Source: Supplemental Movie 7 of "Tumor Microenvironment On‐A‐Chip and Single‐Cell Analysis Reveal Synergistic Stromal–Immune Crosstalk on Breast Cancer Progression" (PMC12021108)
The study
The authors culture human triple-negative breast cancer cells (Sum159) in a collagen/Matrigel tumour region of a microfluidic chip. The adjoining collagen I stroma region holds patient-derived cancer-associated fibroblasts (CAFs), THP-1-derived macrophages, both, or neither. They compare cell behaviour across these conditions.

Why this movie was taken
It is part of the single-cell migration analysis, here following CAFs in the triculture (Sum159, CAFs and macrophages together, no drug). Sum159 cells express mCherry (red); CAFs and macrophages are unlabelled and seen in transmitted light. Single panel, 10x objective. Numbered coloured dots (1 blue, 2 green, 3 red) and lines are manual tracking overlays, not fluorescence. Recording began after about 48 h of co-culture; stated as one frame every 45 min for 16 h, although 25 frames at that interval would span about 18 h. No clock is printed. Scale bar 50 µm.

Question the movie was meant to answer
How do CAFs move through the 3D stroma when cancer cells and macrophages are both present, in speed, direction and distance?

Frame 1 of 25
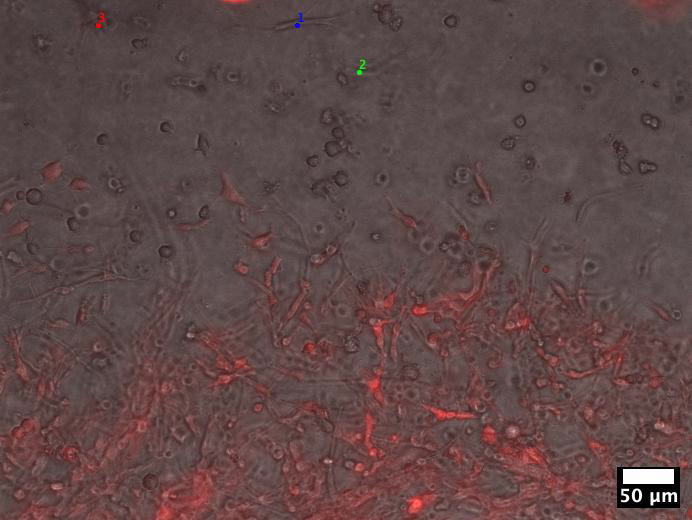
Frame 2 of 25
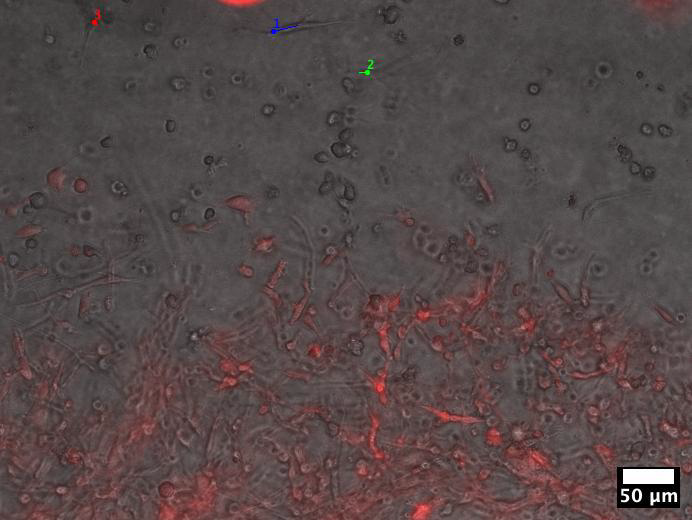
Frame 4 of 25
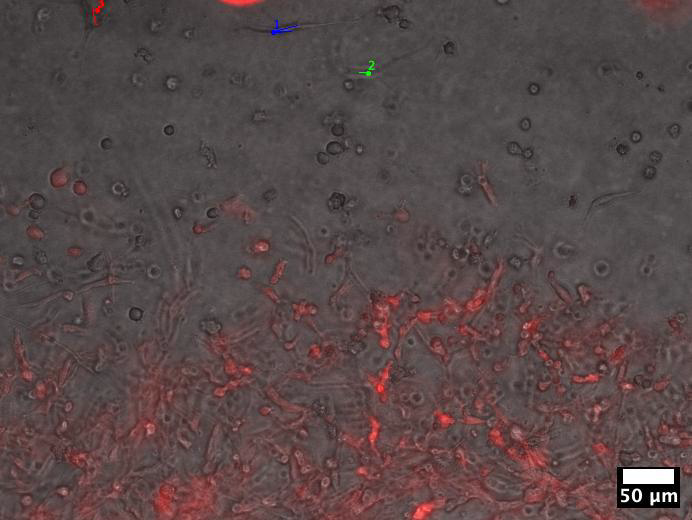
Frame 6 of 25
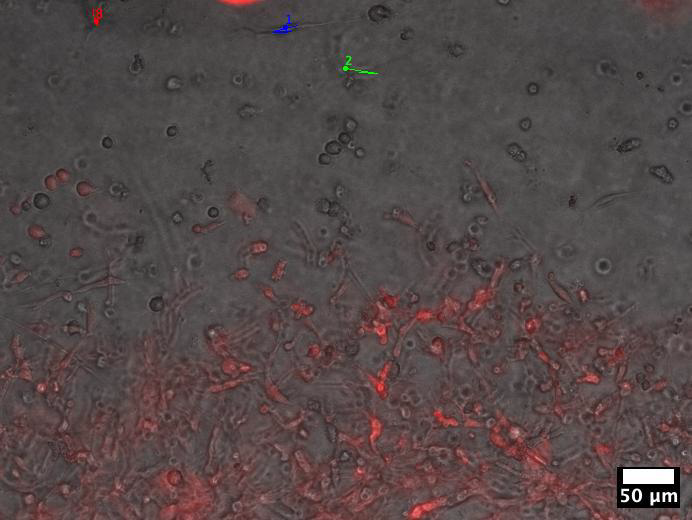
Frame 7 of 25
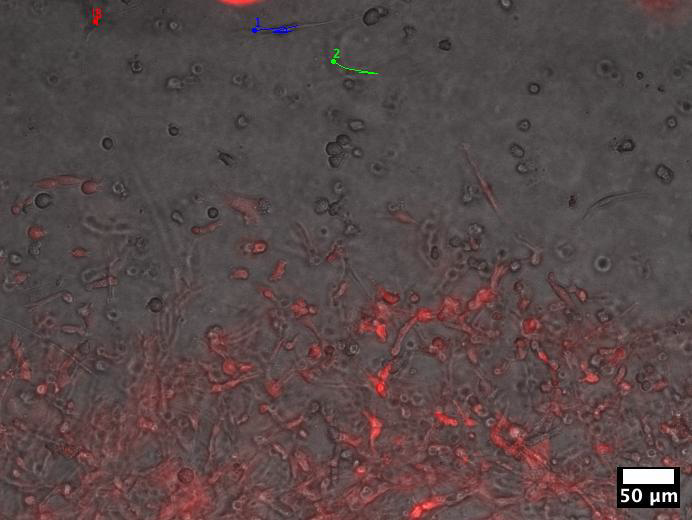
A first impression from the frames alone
The Sum159 chain rewires: one connection breaks, a new limb bridges to the same cell, then segments and breaks. Seen: early on, the bright lower Sum159 cell lines up with the cluster directly above it. By about frame 4 that link has a gap. A smooth, tube-like limb from the arch then curves toward the lower cell (frames 5-9), appears continuous with it (about frames 10-14), looks segmented (frames 15-16) and has separated by frame 18. The notes record the final break but not the earlier exchange of partners. Inference: the strand network may remodel by making and breaking links, as in network or vasculogenic-mimicry-like behaviour, instead of simply loosening. Projection overlap could mimic a junction.

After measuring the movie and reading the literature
Two linked cancer cells change contacts and part
In one spot of a breast-tumour chip, a bright cancer cell lost its apparent link to one neighbour, seemed joined for a few hours to a second neighbour that had been beside it from the start, and the second link then parted too, which most likely reflects ordinary rearrangement of crawling cells, though real contact between them could not be tested.

This is one sequence in one field. Whether the cells truly touch was not testable: there is no depth information, no membrane label and no label on the stromal cells.

In frames 1-3 two structures reach toward a bright Sum159 cell: a bright leg from a cluster on the left and, beside it, a dim elongated limb. At frame 4 the bright leg rounds up and retracts. Red excess along it falls from 22-36 in frames 1-4 to 1-8 in frames 8-10, the level of empty stroma, so the first loss is real in two dimensions. The same axis regains some red at frames 12-13 and 21-23, so a brief re-contact is not excluded.

The limb did not grow in as a replacement. It was visible from the first frame and then thickened and straightened. A granular unlabelled cell, macrophage-like in appearance, covers the supposed junction in frames 4-10 and moves off at frame 11, when a continuous outline is seen. The red measurements disagree about when contact began: the traced axis stays dim to frame 9, whereas the subtracted gap signal is already up by frame 7.

From frame 14 a cap and pinch appear in the middle of the limb, and by frames 17-20 the pieces are apart in transmitted light. The last break is therefore not at the contact that had supposedly formed. Red does not confirm it: it does not drop at the pinch, and its steps follow compression blocks.

Supplemental Movies 6 and 8 are the same field. In single crops of three independent movies I saw about four apparent link losses by eye: one in Mono, two in CoM, one less clear in CoCAF. I did not count new links or hand-overs there, so the full exchange is unreplicated rather than shown to be common. The local pattern is not unusually changeable within its movie (rank 0.79-0.83 for stability), though a bright persistent cell helps that rank.

The source paper's live-imaging figure (Fig 2) gives speed, invasion rate and directedness; Figs 1 and 3 give invasion and shape; none shows links. The nearest work I opened describes chain cells whose contacts are sustained, broken and remade, and tumour-cell bridges in Matrigel.

I favour ordinary contact turnover at about 65%, with projection overlap the main rival at about 23%. Network rewiring or mimicry is not supported. A stromal cell parting the cells rests on one coincidence.

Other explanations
1. Projection overlap, no junction. For: 10x view, dim axis red at the gap, site covered in frames 4-10. Against: continuous outline in frames 11-13; the lower piece stays with the bright cell through frame 23. Decisive test (z-stack) impossible here. About 23%.
2. Regulated network remodelling or vasculogenic-mimicry-like behaviour. For: arch and tube look; partial return of red on the first axis at frames 12-13 and 21-23. Against: no lumen or marker data, no stable re-link seen. Absence of a lumen is not testable at this resolution. About 5%.
3. Macrophage or CAF-like process parts the cells. For: the dark cell reaches the first junction at frames 3-4 as it opens; a thin process crosses the second break from frame 15. Against: one coincidence each, many unlabelled cells in the field, 1 link loss in Mono without stromal cells; no proximity null was run. About 5%.
4. Division of the limb cell. For: one tube becomes two pieces. Against: no whole-cell rounding seen, but 45 min sampling could miss it. About 2%.
5. Compression. Explains red block edges at y=336/352/368; does not explain the cap and pinch in transmitted light.

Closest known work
Nearest opened: PMC3367809 (passages). Same: chain cells extend and retract contacts that are sustained, broken and re-established. Differs: neural crest, filopodia, cited in a modelling paper.
PMC5338862 (passages): cell bridges between tumour-cell aggregates in 3D Matrigel, melanoma and, by citation, breast lines. Differs: those bridges contract and pull aggregates together; here the limb parts.
PMC5698427 (passages): MDA-MB-231 networks in 6 mg/ml but not 2.5 mg/ml collagen; here 1-2 mg/ml, other cell line, so it argues against mimicry only weakly.
Abstract only: PMC5304230 (melanoma contact loosening), PMC5929404 (macrophages disrupt colon tumour junctions).
Left as new: one undescribed instance in Sum159 triculture, no new principle.

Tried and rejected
S6 and S8 as replicates: rejected, same field. Red gaps as proof of segmentation: rejected, minima fall on compression block edges and red does not fall at the node after the break. Normalised path brightness as a late-brightening measure: replaced by raw off-axis-subtracted values, because the reference cell moves. Lower-limb values in frames 2-5 are negative (-4 to -17), contaminated by the bright leg beside it. Unusual local turnover: not found. Comparing turnover between conditions: descriptive only.

